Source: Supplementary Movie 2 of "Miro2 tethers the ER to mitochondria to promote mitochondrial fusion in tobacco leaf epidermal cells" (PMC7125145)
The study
The authors use quantitative imaging and optical tweezers in living leaf epidermal cells of tobacco (Nicotiana tabacum) to study the GTPase Miro2, mitochondrial shape and movement, and how mitochondria relate to the ER.

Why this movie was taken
It is one of the basic optical trapping recordings, in a cell transiently expressing only two markers: a mitochondrial inner membrane marker (green) and an ER lumen marker (magenta). Latrunculin b, which depolymerises actin, was used to stop the organelles' own movement. A laser trap (40 mW) holds one mitochondrion while an automated routine moves the microscope stage 6 µm at 6 µm/s, so the mitochondrion is displaced relative to the rest of the cell. Single merged panel, two-channel TIRF microscopy. Recording starts with the stage movement; frames are 0.1 s apart and the printed clock runs from 0.0 to 1.0 s. Scale bar 5 µm.

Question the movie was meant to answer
When a trapped mitochondrion is moved relative to the cell, what does the nearby ER do?

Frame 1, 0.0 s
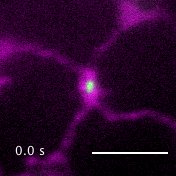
This is the thin cortical cytoplasm of a leaf epidermal cell, pressed between the vacuole and the outer wall, where the ER spreads as a continuous network of tubules, junctions and small flat cisternae. Mitochondria sit among these membranes. In an untreated cell, myosin motors on actin filaments drive most organelle movement and ER remodelling. Latrunculin b has removed that drive, so large displacements here should come mainly from the trap and stage.

At the start of the stage movement, a single mitochondrion, marked at its inner membrane and a little under 1 µm long, lies within a bright ER body about 2 µm long. Lumen marker surrounds it on all sides, and about four tubules converge there, the upper right one fading before it reaches the body. The tubules curve gently, so they are not obviously taut. The ER body is probably a small cisterna or an enlarged junction wrapped around or lying against the mitochondrion.

Overlap at this resolution shows closeness but not attachment. Pulling tests that: a free mitochondrion should slip out and leave the ER behind, whereas a tethered one should drag or stretch it. Entanglement could also make the two move together. So could the trap gripping ER directly, although work on trapped Golgi bodies in plant cells states that ER cannot be trapped (PMC5853478).

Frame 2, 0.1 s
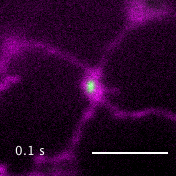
The trap now holds the mitochondrion almost still while the stage carries the rest of the cell past it, so within the cell the mitochondrion is being pulled toward the lower left. Distant ER, such as the upper right cisterna and the lower tubule, has moved about 0.5-0.55 µm, a little under the 0.6 µm expected at 6 µm/s, probably because the stage is still getting up to speed.

The ER body already yields. Its lower end shifts with the network, but its upper end advances only about 0.3 µm, and the side next to the mitochondrion lags most and still wraps it with lumen signal, so the body bends toward the mitochondrion, which is now off-centre on the side facing the pull. On the opposite side a short, dim ER spur begins to emerge, its far end staying in place within the cell, as if the body were being drawn off it. Some slippage inside the body and some local drag on its membrane probably both occur.

Partial following fits a compliant tether, but a mitochondrion pressing on the wall of a surrounding ER pocket would look the same, as would the trap acting weakly on ER. The mitochondrion has not left the body, so larger displacement must separate these.

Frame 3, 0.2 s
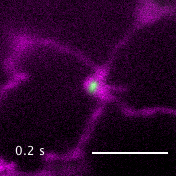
The ER around the mitochondrion is now being drawn out of line with the rest of its network. Distant cisternae and the lower tubule advance another 0.6-0.7 µm with the cell, but the mitochondrion moves only about 0.2 µm, so within the cell it has been pulled roughly another 0.5 µm. The ER body has become a wedge: its lower arm keeps up with the network, its upper arm still lags at about 0.5 µm, and its tip stays with the mitochondrion. Lumen signal still caps the mitochondrion's leading, upper-left side, though its lower edge is only thinly covered. Behind the body, the short ER spur is now clearer while its far end holds its place in the cell.

This makes simple slippage through the body less likely, because the membrane ahead of the mitochondrion is keeping up with it. The tubules still move mostly with the cell, so the body itself probably absorbs most of the strain by deforming. The mitochondrion's small drift suggests resistance to the trap, from either ER or viscous cytoplasm. A tether, a pushed pocket wall and ER held by the trap all remain possible.

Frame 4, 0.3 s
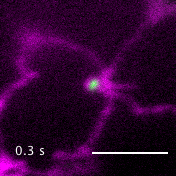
The trapped mitochondrion is pulling out a short ER protrusion, and the upper part of the junction behind it continues to be dragged along. Distant cisternae and the right-hand tubule bend travel about another 0.6 µm with the cell, but the mitochondrion moves only about 0.15 µm. The upper part of the ER body is in between, at roughly 0.4 µm, while its lower end still keeps pace, so the junction is being skewed as well as drawn out. Its connected tubules bend to match: the lower one curves near the junction, while the upper left one arches more strongly, as if its ends were being brought closer together.

The mitochondrion now sits in a rounded ER tip, joined to the body by a broad neck. Lumen marker still rims its leading side, though more thinly, and blur may exaggerate that rim. ER membrane and lumen are probably flowing into the protrusion. Continued following strengthens the case for mechanical coupling, but a tether, enclosure in a pushed pocket and direct trapping of ER still fit.

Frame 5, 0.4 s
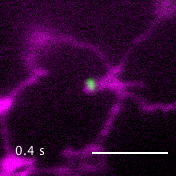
The mitochondrion now separates quickly from the ER junction, and the ER between them thins toward a tubule. Distant ER travels about 0.6 µm with the cell and the junction nearly keeps pace at 0.5-0.6 µm, so it lags less than before. The mitochondrion instead shifts almost 0.2 µm the opposite way, reversing its earlier drift, and its long axis turns. It is probably moving back toward the trap centre.

That shift may mean that resistance has dropped, although it is small enough to be wobble in the trap. One explanation for a drop is a change from bending a broad ER body to drawing a narrow tubule: in membranes pulled from artificial vesicles, force peaks as a tubule forms, then falls to a plateau (PMC10744658). Partial slippage or loosening of the attachment could also lower it.

Lumen marker is dimmer in the neck than in the junction but persists beneath the mitochondrion, mainly at its lower left, while its upper side is nearly bare. ER therefore still accompanies it, but a complete surrounding pocket now looks less likely. A local tether, partial wrapping and direct trapping of ER remain possible.

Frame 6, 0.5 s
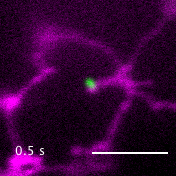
The mitochondrion is now drawing a distinct ER tubule out of the junction. Distant ER and the junction both advance about 0.6 µm with the cell while the mitochondrion stays nearly still, so the junction has stopped lagging and almost all the new separation is taken up by the tubule. The neck lengthens by about 0.5 µm yet stays about as bright and carries lumen marker continuously to the mitochondrion, so membrane and lumen are probably flowing in from the junction fast enough to keep pace. This weakens the idea that the attachment was loosening at 0.4 s and favours the change from bending an ER body to extending a tubule.

Lumen signal lies mainly below and behind the mitochondrion, while its leading upper-left side looks bare. An ER pocket pushed from inside should have membrane ahead of it, so towing by a local attachment now fits better, unless a very thin ER layer is missed. Direct trapping of the ER tip remains possible, and the tether's molecules cannot be identified here.

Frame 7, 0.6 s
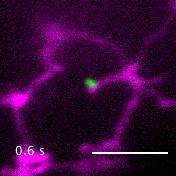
The mitochondrion keeps lengthening the ER tubule, and the network behind yields little. Distant ER and the junction move on with the cell by about 0.5-0.6 µm while the mitochondrion stays almost still, so nearly all the new separation, roughly 0.5 µm, goes into the tubule. The tubule now looks narrower and more even, and its lumen marker remains continuous. The junction has not visibly shrunk, so membrane probably comes partly from the broad neck and partly from the wider connected ER. The mitochondrion's steady position suggests that the pulling force has not risen much, as expected once a tubule has formed, though a stiff trap would hide small changes.

Lumen marker still lies along the mitochondrion's lower and trailing side, leaving its leading side bare, which again favours a local attachment. The mitochondrion's long axis also turns by about 20° toward the line of the tubule, continuing a turn of similar size in the previous interval, possibly because the pull is off-centre. Direct trapping of the ER tip remains possible.

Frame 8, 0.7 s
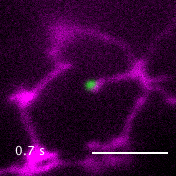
The mitochondrion keeps towing the ER, but the contact between them has shifted to its trailing side. It moves only about 0.1 µm while distant ER and the junction advance about 0.5 µm with the cell, so the tubule grows by roughly another 0.5-0.6 µm. Lumen marker that lay largely beneath the mitochondrion now sits behind it as a small swelling facing the junction. The mitochondrion looks rounder and its long axis has swung about 50°, almost into line with the tubule. A local attachment could do this, swinging into line with the pull.

The ER tip is now offset from the mitochondrion, which stays near the trap, so direct trapping of ER becomes less likely, though not excluded. Partial slippage of the contact could also produce the offset. Lumen marker dims just behind the swelling but still reaches the junction, probably because the tubule is thinning faster than lumen refills it, although a slight lift out of the TIRF layer would look similar.

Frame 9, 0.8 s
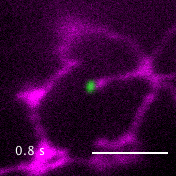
The mitochondrion still tows the ER, but their contact appears to be reduced to a small spot on the mitochondrion's trailing, upper-right side. Distant ER and the junction advance about 0.5-0.6 µm with the cell, while the mitochondrion shifts only about 0.1 µm. The swollen ER tip moves in between, roughly 0.25 µm toward the junction. About half of the new separation therefore lengthens the tubule, and the rest widens the offset between tip and mitochondrion.

The overlap seen at 0.7 s has almost gone, although lumen signal still meets the mitochondrion's edge. The mitochondrion's long axis has swung on past the line of the tubule and now lies across it, so the alignment at 0.7 s was brief and a small contact seems to leave it free to turn. The contact may be sliding or peeling, or the tip may be reshaping behind a fixed tether too fine to resolve. The tip leaving the trapped mitochondrion makes direct trapping of ER less likely still. The stretch behind the swelling stays dim, so lumen has not yet evened out along the tubule, but the marker there is continuous and the tubule has not broken.

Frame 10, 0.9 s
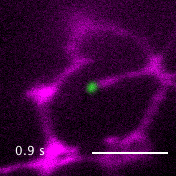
The mitochondrion still draws on the ER, but the new length now comes from the swollen tip rather than from the tubule behind it. Distant ER and the junction advance about 0.6-0.7 µm with the cell, the mitochondrion shifts only about 0.1 µm, and about 0.5 µm of new separation opens between mitochondrion and junction. The swelling draws out into a longer, dimmer taper whose middle keeps roughly its place in the cell, while the dim tubule between taper and junction hardly lengthens.

The leading end of the taper still reaches the mitochondrion's trailing edge, but it has dropped back by a further 0.15-0.2 µm and its lumen signal there has roughly halved. Lumen and membrane stored in the swelling are probably spreading into the stretched part nearest the contact. A small tether drawing out the tip fits this, and so does a contact that is still sliding or peeling; the frames do not separate them.

ER remains continuous from the junction to the mitochondrion's edge, now over 3 µm. The junction still keeps pace with the cell, so it is not visibly pulled further out of place.

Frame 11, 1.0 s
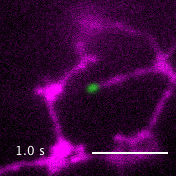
The mitochondrion and ER still look linked as the programmed 6 µm displacement ends, but the strain now falls on the segment beside the contact. The mitochondrion barely moves, while distant ER and the junction advance only about 0.5 µm. ER tubules also sharpen across the cell, so the stage is probably slowing, and narrowing here may simply be less motion blur.

The lumen-rich taper moves with the junction, so the tubule behind it hardly lengthens. Instead, the stretch between taper and mitochondrion grows by about 0.5 µm, and its lumen marker fades to a faint trace at the mitochondrion's edge. The membrane there may be thinning faster than lumen fills it, or the contact may be slipping. The mitochondrion's own marker dims by about a tenth too, so a slight lift out of the TIRF layer could add to the fade. Its long axis again lies close to the line of the tubule, which would fit a remaining pull, though it has turned both ways and this is weak evidence.

The ER shows no obvious snap-back. Overall, a small, persistent tether best explains how this mitochondrion drew a tubule from the ER, though its molecules and strength remain unknown.

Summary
ER tubules can be drawn from existing membrane by a local pull; myosins on actin normally provide much of that force in plant cells. Here, with latrunculin b used to remove that drive, the trapped mitochondrion becomes the pulling point. At 0.0 s it overlaps a bright ER body where several tubules converge. From 0.1 to 0.3 s the cell moves past it, and the body bends into a wedge and then a short protrusion around the mitochondrion. The junction's upper end lags while its lower end keeps pace, and a short ER spur is exposed on the side away from the pull. At 0.4 s the junction nearly keeps pace, the neck thins and the mitochondrion shifts back slightly, possibly because resistance falls as a narrow tubule forms. From 0.5 s that tubule lengthens while the junction travels with the cell, so membrane and lumen are probably supplied by the connected ER. The contact shrinks to the mitochondrion's trailing side by 0.7–0.8 s. From 0.8 s a lumen-rich swelling stays roughly in place within the cell, and the stretch between it and the mitochondrion takes up most of the extension. At 1.0 s mitochondrion and junction are nearly 5 µm apart, and only faint lumen signal reaches the mitochondrion.

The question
The nearby ER follows the mitochondrion: its junction body deforms first, then extends a new tubule while most of the network stays in place relative to the cell. The movie shows this clearly, best at 0.3, 0.5 and 0.8 s. It answers only partly whether the two organelles are tethered. Extension with the mitochondrion's leading side bare (0.5–0.6 s), then with the ER tip offset from it (0.7–0.9 s), favours a small attachment over a pushed pocket or directly trapped ER. ER is also stated not to be trappable in plant cells (PMC5853478). In the companion recording made with the same movement (Supplementary Movie 3), a mitochondrion draws only a faint ER strand and is free of it by about 0.6 s, so closeness and drag alone need not carry ER along; that ER is a wider sheet, so the match is imperfect. The fading link at 1.0 s leaves slippage possible. Two recordings cannot establish how common or strong the link is, or what molecules form it.

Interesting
First, broad overlap gives way to a contact on the trailing side (0.0, 0.5, 0.8 s), and the mitochondrion turns repeatedly meanwhile. A few local tethers may bear the load, with the rest of the overlap being mere proximity. I am moderately sure; super-resolution imaging with an ER membrane marker and a split-fluorescent contact reporter could test it.

Second, the junction's upper end lags from 0.1 to 0.3 s, ends up roughly 0.7 µm from its original place in the cell, and then holds from about 0.5 s without springing back. This could reflect a force barrier to tubule formation, after which the connected tubules, the opposite spur or ER–plasma membrane anchors hold the junction; anchoring was inferred when trapped Golgi bodies remodelled plant ER (PMC4809892). The lag is clear, but the mechanism is a guess, and the mitochondrion's small recoil at 0.4 s is within the wobble of a trapped mitochondrion. Calibrated trap force, different pulling speeds and labelled contact-site proteins would help.

Third, lumen marker gathers into a swelling at 0.7–0.8 s, which then spreads into a taper and is left behind, going from about 0.7 to 1.7 µm from the mitochondrion by 1.0 s. Lumen filling may lag behind membrane extension, or the contact may be slipping; I am unsure. Imaging membrane and lumen together through a hold and after trap release would separate these.

